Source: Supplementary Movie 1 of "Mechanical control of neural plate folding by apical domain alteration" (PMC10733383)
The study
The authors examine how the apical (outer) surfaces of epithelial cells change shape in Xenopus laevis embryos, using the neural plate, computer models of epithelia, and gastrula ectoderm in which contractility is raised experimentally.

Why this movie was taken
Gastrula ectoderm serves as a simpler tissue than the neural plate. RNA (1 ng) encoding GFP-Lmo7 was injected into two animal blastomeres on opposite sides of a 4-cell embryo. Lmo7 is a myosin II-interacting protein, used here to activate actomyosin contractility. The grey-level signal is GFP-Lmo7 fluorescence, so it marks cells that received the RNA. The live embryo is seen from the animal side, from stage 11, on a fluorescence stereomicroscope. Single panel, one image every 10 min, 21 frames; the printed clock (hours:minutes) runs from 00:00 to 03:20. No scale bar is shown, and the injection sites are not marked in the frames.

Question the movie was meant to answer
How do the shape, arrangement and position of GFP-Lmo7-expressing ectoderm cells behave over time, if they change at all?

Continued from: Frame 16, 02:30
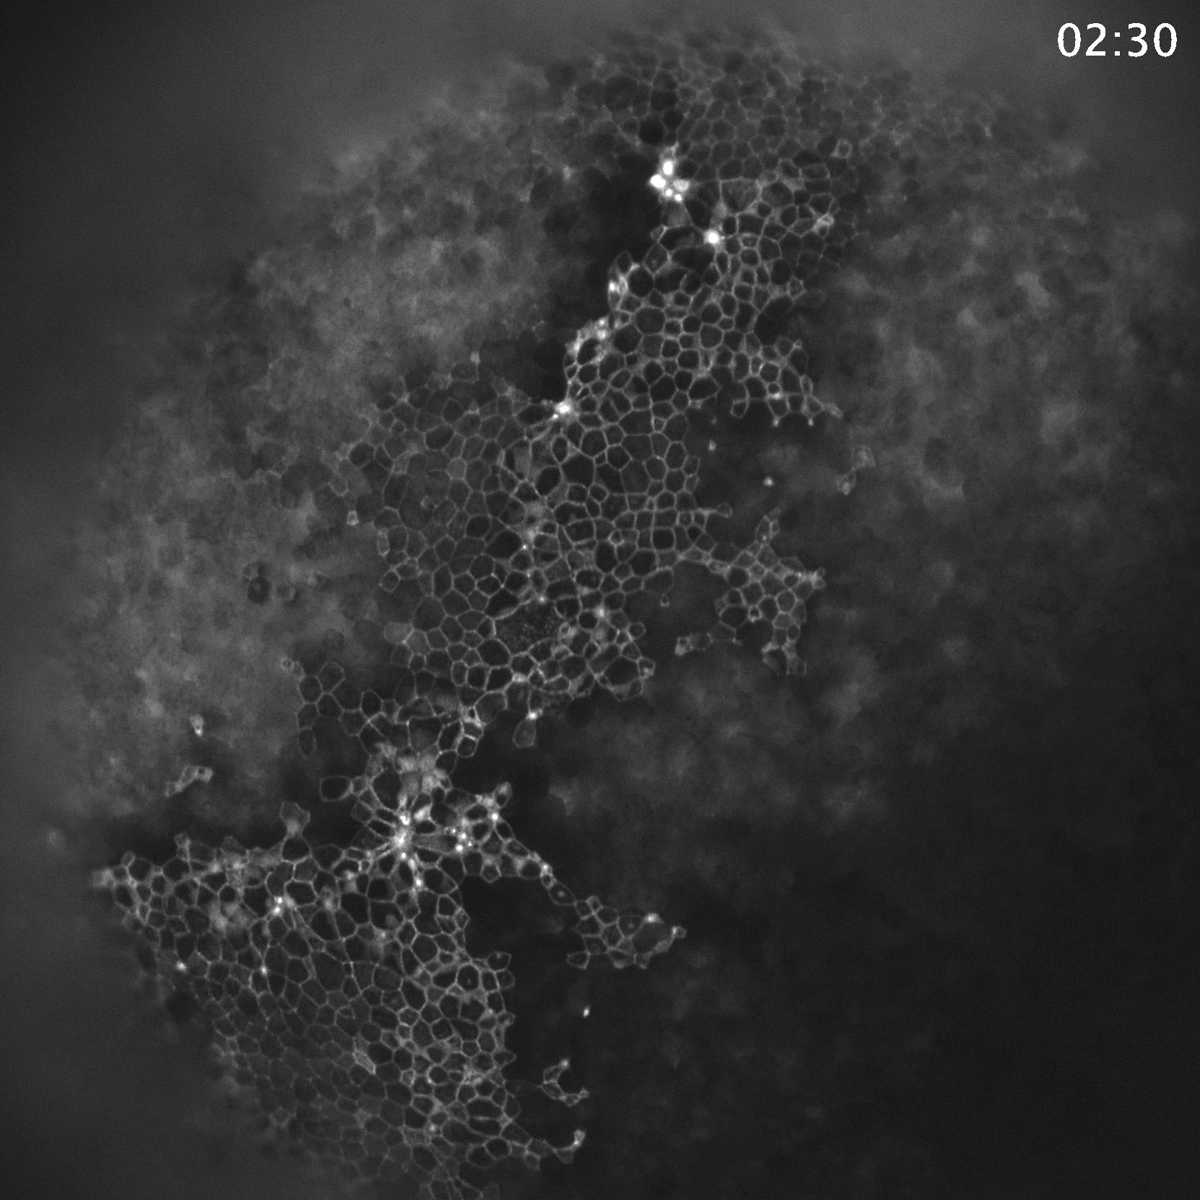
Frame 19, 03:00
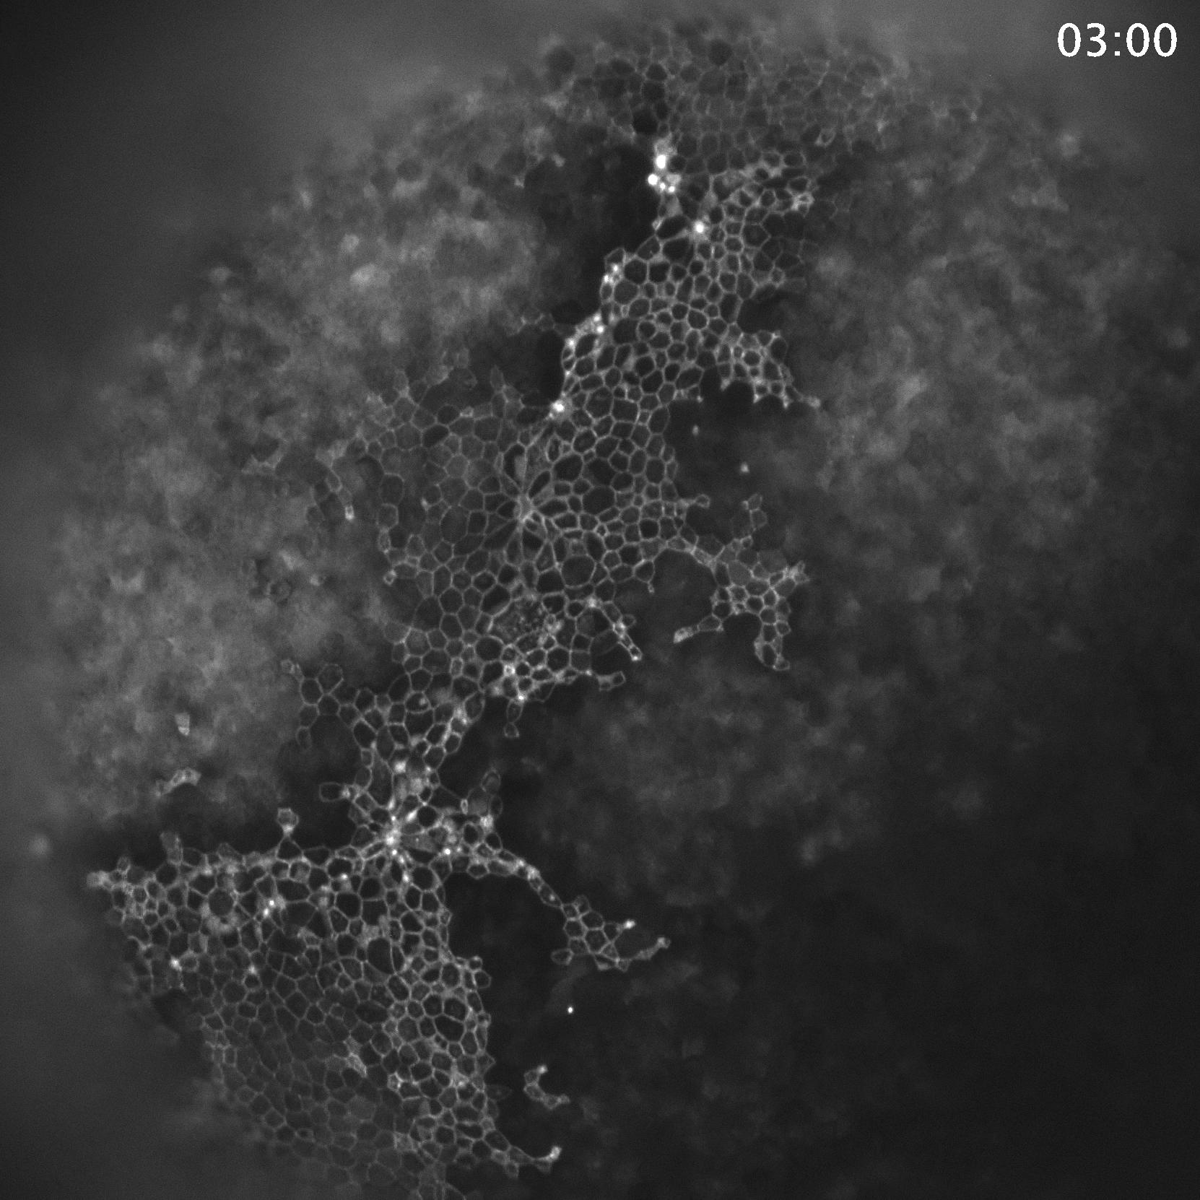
A bright apex in the middle of the band constricts sharply, and its neighbours are drawn into a new rosette. It occupies the patch left by the broad cell that pinched at 01:20, so it is probably that cell or its daughters. Its diffusely labelled surface shrinks slowly until 02:50, then within 10 minutes narrows to a small GFP-Lmo7 star with elongated cells converging on it. A period of slow loss followed by rapid collapse fits a tug-of-war in which resistance gives way once one apex pulls hard enough. Probably medioapical and junctional myosin shrink this apex, while adherens junctions pull the attached cells into wedges. From the surface, early ingression would look similar.

Beside the older hub, bright apices also contract to smaller spots, so recruitment continues three hours in. The established foci persist, as does the pointlike outlying cell. The broad apex with GFP-Lmo7 puncta remains open but is about a quarter smaller, so it is no longer a clear loser. Marked tissue through the middle and far end of the band also contracts by several percent as a whole, so shrinkage is not confined to single cells.

At the flank nearest that apex, open marked polygons narrow into thin strands, and the outlying group also thins. Unmarked neighbours may be expanding between them, or marked cells may be shrinking or rearranging; their unlabelled borders leave this unresolved.

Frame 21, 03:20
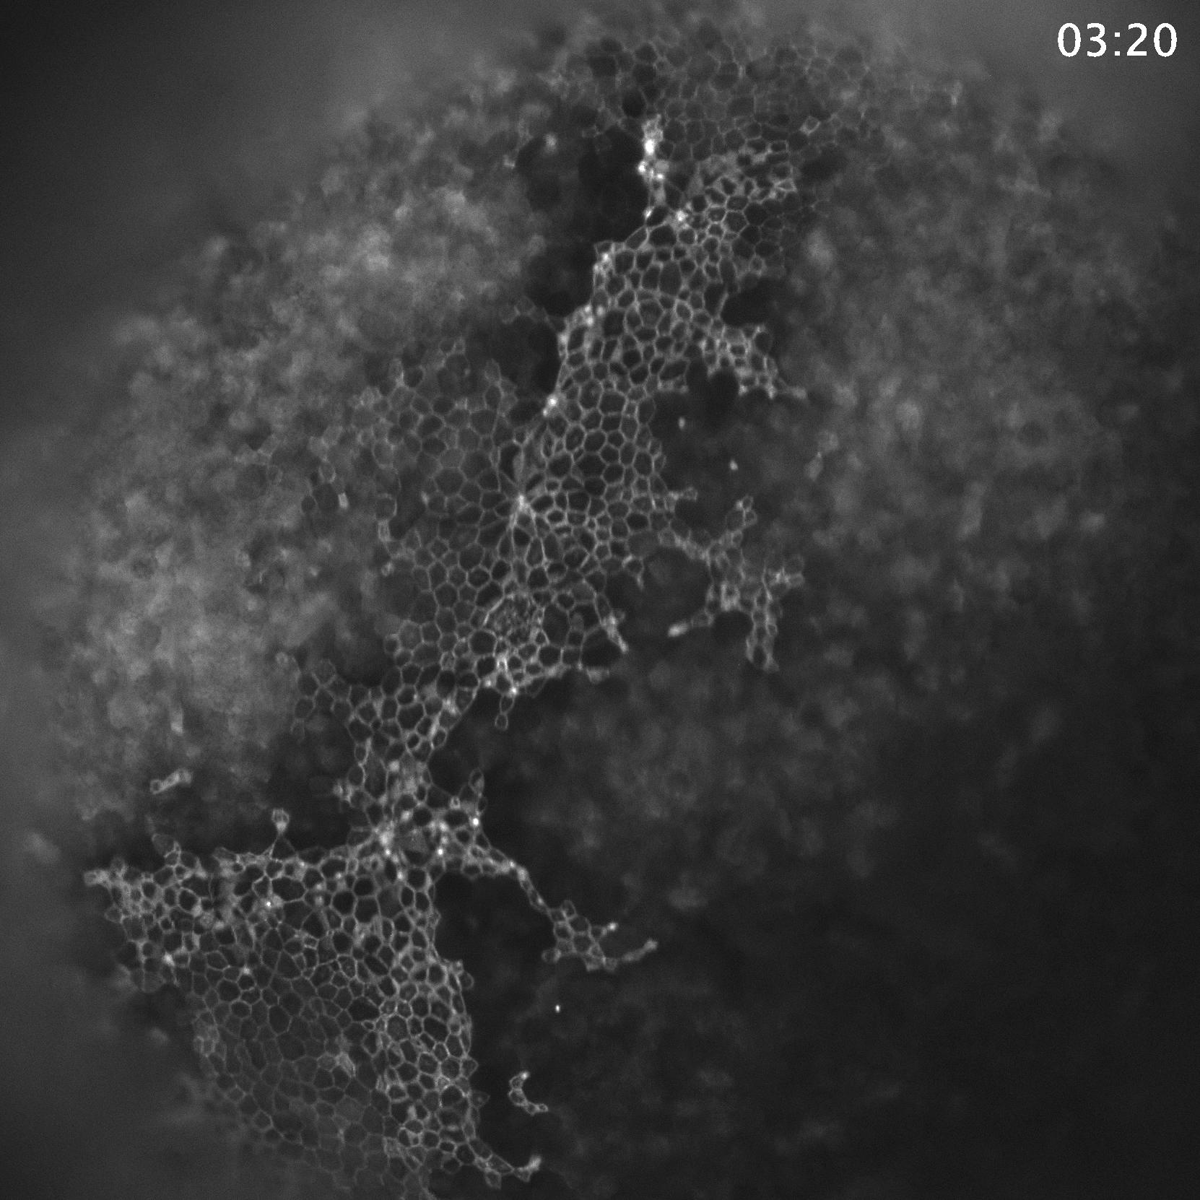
The mid-band cell finishes compacting: its star-shaped apex tightens over 20 minutes into a bright GFP-Lmo7 point, and the wedge-shaped cells around it stay attached and stretched. This is what the tug-of-war predicts, with one strongly contractile apex shrinking while its junctions drag on neighbours that cannot match it. The focus is still at the surface, so it has not completed ingression, though it could be starting.

Elsewhere the pattern mostly holds. The older hub keeps several separate foci around open cells, the pointlike outlying cell persists, and the broad punctate apex is still open but rounder, with brighter puncta. The bright cluster at the far end draws out into a short chain, possibly under tension along it; its dimmer foci may reflect focus.

Over the whole movie, the strongest constrictions are single and asynchronous, and marked neighbours often stretch. There is also a weaker shared response: the tissue around the older hub ends about a fifth to a third smaller and the band a little narrower, while the flanks spread, as epiboly would predict. No shared furrow or bending is apparent from the surface. This fits raised contractility driving constriction cell by cell, but without a control clone the movie does not show that Lmo7 is sufficient; coordinated folding probably needs additional cues.

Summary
Ectoderm cells are joined by adherens junctions, so an apex shrinks only if its actomyosin outpulls its neighbours. GFP-Lmo7 marks a mosaic band whose cell borders are labelled unevenly and whose cells are mostly open polygons at 00:00. By 00:30 the tissue around a strongly expressing hub has lost about a fifth of its surface, while cells also divide. By 01:00 a bright axial cell, star-shaped from early on, has lost well over half its apex beside wedge-shaped neighbours. By 01:30 an outlying cell has closed to a point. By 02:00 the hub is a rosette of tight foci among elongated cells, and by 02:30 these separate into individual points, while some other narrow cells have re-expanded. A broad mid-band cell that pinched into two lobes at 01:20 leaves a bright apex that shrinks slowly until 02:50, then collapses into a second rosette by 03:00 and a point by 03:20. Probably Lmo7 recruits myosin II, and small differences in contractility are amplified as strong cells stretch weak ones. Division also makes cells smaller, so falling apex size is not constriction alone. No shared furrow is visible.

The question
GFP-Lmo7 cells change, and heterogeneously: some constrict to small bright foci, while marked neighbours stay open or elongate toward them. Their arrangement shifts from a polygonal mosaic to one interrupted by rosettes, and marginal groups thin into strands. Neighbour relations are largely kept, but position changes: the hub region ends about a fifth to a third smaller, the band narrows by roughly a tenth, its two main foci move about 8% farther apart, and the flanks spread by about 20–40%. Marked tissue thus lags behind the spreading around it. The movie answers the question clearly for shape and arrangement (01:00, 02:00, 02:30 and 03:20 against 00:00), but only partly for position and cause, because the curved embryo is seen in projection and depth is hidden. Without a control clone, a myosin marker or tension measurements, competition between contractile cells and Lmo7's causal role remain inferences. In a companion recording whose clock matches the ZO1-only control, a few small apices also appear among larger ones, so a small apex alone is not proof of an Lmo7 effect; none there was seen to collapse to a point with a rosette.

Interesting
1. The mid-band apex stays broad for over an hour after pinching, then collapses within about 10 minutes. This could reflect a contractility threshold, recovery after division, or altered pull from neighbours. I am confident of the delay and sudden change, less of cell identity, and not of cause. Tracking GFP level and apical area with a myosin reporter, then ablating a neighbour, would distinguish these.

2. An isolated cell closes to a point in about 30 minutes and then persists at the surface to the end, nearly two hours. Constriction may therefore be separable from ingression. Confidence is moderate, because depth is unseen; a faint diffuse patch beside the point could be its cell body below the surface. Confocal cross-sections with a membrane marker would show whether such cells lengthen or sink.

3. Small marked groups surrounded by unmarked ectoderm compact strongly, and flank groups thin into strands around unmarked patches. In the companion mosaic Lmo7 recording, isolated cells likewise shrink while cells inside the clone stay more open, as expected if unmarked neighbours resist less. Confidence in the mechanism is low here, because unmarked expansion, division or loss of marked cells could contribute. A second membrane colour in all cells, compared with clones expressing GFP alone or treated with a myosin inhibitor, would test this.

